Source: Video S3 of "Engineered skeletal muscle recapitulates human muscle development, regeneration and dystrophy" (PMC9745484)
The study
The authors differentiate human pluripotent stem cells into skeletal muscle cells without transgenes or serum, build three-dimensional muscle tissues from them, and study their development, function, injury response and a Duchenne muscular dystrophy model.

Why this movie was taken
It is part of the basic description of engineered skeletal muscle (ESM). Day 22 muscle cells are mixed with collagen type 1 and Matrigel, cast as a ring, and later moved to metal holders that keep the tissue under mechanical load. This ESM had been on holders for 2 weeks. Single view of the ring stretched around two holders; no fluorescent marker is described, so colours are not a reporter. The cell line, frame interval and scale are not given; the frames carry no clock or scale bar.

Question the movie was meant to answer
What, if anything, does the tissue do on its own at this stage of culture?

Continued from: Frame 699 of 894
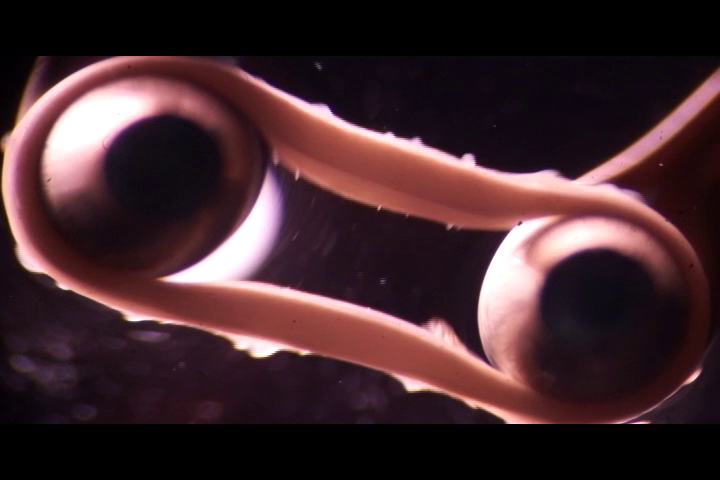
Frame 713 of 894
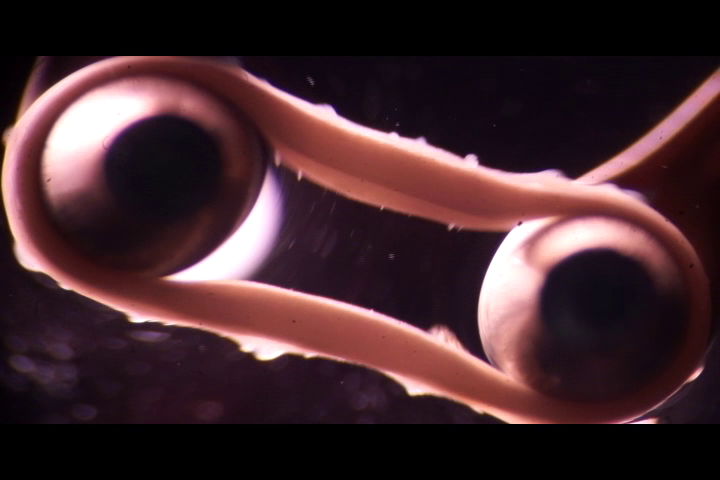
The muscle has come to rest after its second twitch, probably because its myotubes have relaxed. The lower arm, which had almost stopped, slides quickly toward the strand-side holder with doubled edges, then slows sharply within about five frames and barely moves afterwards. Its outer protrusions travel furthest, while the tuft slips back a little toward the strand-side holder. The upper arm follows by a smaller distance, including the tissue beside the opposite holder that had lagged. Particles keep drifting steadily through the medium.

This fast, damped return matches the end of the first episode and strengthens the recoil reading: calcium is probably back in the sarcoplasmic reticulum, few myosin heads remain attached, and stretched collagen carries the tissue back. Renewed shortening around the strand-side loop is now less likely, since it should show continued pull.

Both episodes ran the same sequence over roughly thirty frames, which suggests a reproducible whole-tissue event. One interval between two twitches cannot establish a rhythm, and the cause of firing remains unseen.

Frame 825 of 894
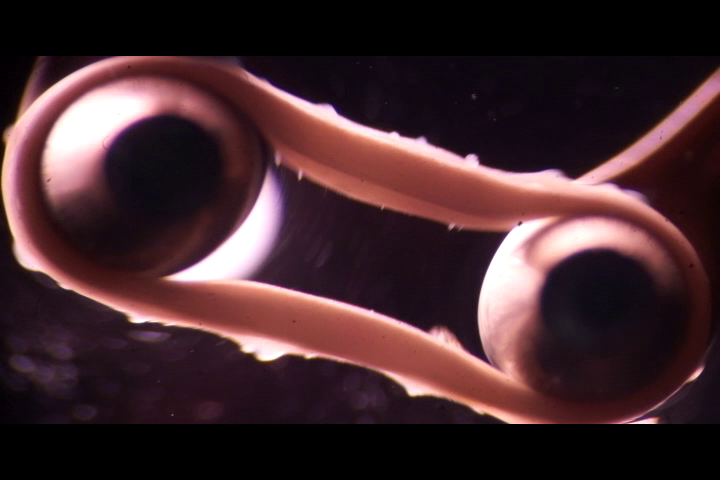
The muscle stays at rest, which supports the reading that its myotubes have relaxed after the second twitch. Protrusions on both arms, the tuft beside the strand-side holder and the bow of the cord show no sudden shift in any second frame, while particles still drift through the medium. As after the first twitch, the cord creeps very slowly over the last few per cent of its excursion back toward rest, as a viscoelastic collagen matrix would, until passive tension is again balanced by the holders.

No further episode, even a brief one, appears. The pause is still shorter than the roughly 285 frames between the two onsets, so its length alone does not argue against a rhythm. However, a strict rhythm at that spacing would place an earlier twitch near frame 110, and the tissue was still then. Irregular firing therefore seems more likely, perhaps because enough myotubes only occasionally depolarise together, but two events are too few to decide.

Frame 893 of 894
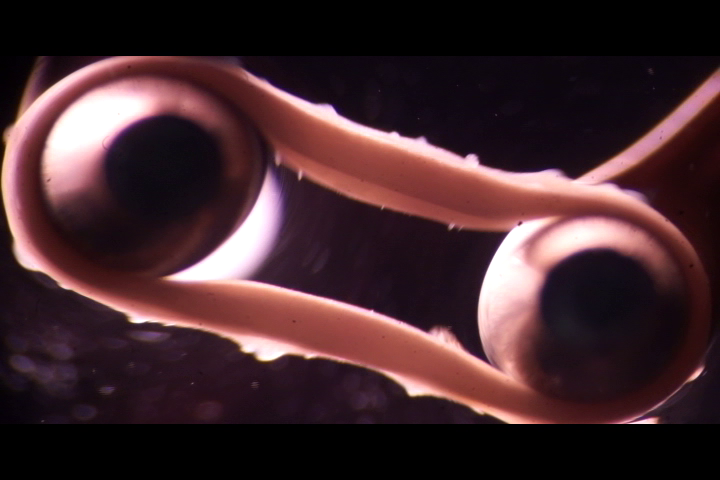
The muscle stays at rest to the end of the movie, so its myotubes are probably still relaxed after the second twitch. Protrusions on both arms and the bow of the cord keep their places in every second frame, so no further tissue-wide twitch occurs, even a brief one. The loop around the holder opposite the strand sits slightly further round it than at the start, by more than after the first twitch, so each contraction probably let a little tissue slip there. Particles keep drifting past without moving the tissue.

This final quiet cannot test a rhythm, because a third twitch at the same spacing would fall after the recording ends.

Overall, the movie shows a mostly still tissue that twitched visibly twice, each time as a whole ring and in a similar sequence. With no stimulus described and no surge of fluid seen, spontaneous firing by the myotubes is the likeliest cause. It implies working calcium release and sarcomeres, and a matrix able to transmit their force. How the fibres coordinate, and how much force they produce, would need calcium imaging and force recording.

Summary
Myotubes in this engineered muscle ring pull on a compacted collagen cord that links their forces around two holders. When enough myotubes depolarise together, released calcium lets myosin shorten sarcomeres and the cord moves; calcium reuptake and stretched collagen then restore it. This chain is known from muscle physiology; only the movement is visible here.

The ring rested for nearly 400 frames, then moved from about frame 393 to about frame 423. It rested again until about frame 677, moved until about frame 707, and stayed still to frame 893. No frame interval is given, so seconds are unknown. Both episodes began with both arms shifting toward the strand-side holder, as if the loop there pulled first. The upper arm then shortened by up to about 8% along its outer edge, drawing tissue off both loops and bowing inward. Next the lower arm slid toward the opposite holder and its half nearest that holder shortened by about 4–5%, while the upper arm lengthened and lifted. A quick slide and a long, slow creep ended the movement. Largest displacements were about a fifth of the cord's width. By frames 557 and 893 the arms lay close to their shape in frame 1, as expected if the myotubes relaxed; only the loop around the opposite holder stayed slightly shifted.

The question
The tissue twitches, probably by itself: two brief whole-ring contractions, each followed by nearly complete recovery of shape, separated by long rest with no smaller twitch detectable at every second frame. The movie answers clearly that the tissue moves. Frames 393–423 and 677–707 show displacement with fixed holders and no surge of drifting particles, and frames 401 and 689 catch the arms displaced from the shape in frames 1, 557 and 893. Stretches of both arms shorten, so the ring contracts rather than being carried along.

The authors' caption calls these contractions spontaneous, and their companion movie of a similar ring after three weeks on holders also shows long rest broken by one cluster of contractions. The frames themselves answer only partly whether the activity is spontaneous: no stimulus is seen, but an electrical or chemical one cannot be excluded from them. Two events cannot establish a rhythm, and force, calcium and the activity of single fibres are not measured.

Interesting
Both episodes follow nearly the same sequence: strand-side loop, then upper arm, then the junction of the far loop and lower arm. Fixed regional differences in myotube strength, firing time or matrix stiffness could cause this. I am fairly sure of the repetition and of the order of shortening, but unsure of the cause. Calcium imaging with strain mapping, followed by sectioning for fibre density and alignment, would test it.

Large regions move almost together after long silence, with no motor nerve described. In neuron-free rat cultures, myotubes fired bursts in near synchrony, which those authors attribute to electrical coupling, possibly through incomplete fusion [PMC5095645]. Here a few excitable myotubes may likewise recruit others, through such coupling, gap junctions or stretch, or long fused myotubes may span much of an arm. I am unsure. Calcium imaging with gap-junction or stretch-channel blockers, and tetrodotoxin to block sodium-channel action potentials, could separate these.

The cord slides around the holders, so stronger regions stretch weaker ones and the load on each region is not strictly isometric. I am fairly sure, because loop features creep toward whichever arm is shortening while the holders stay fixed, and the far loop ends each twitch slightly further round. Beads bonded to the tissue could track slip, and anchoring the loops while recording force would show whether slip hides tension.

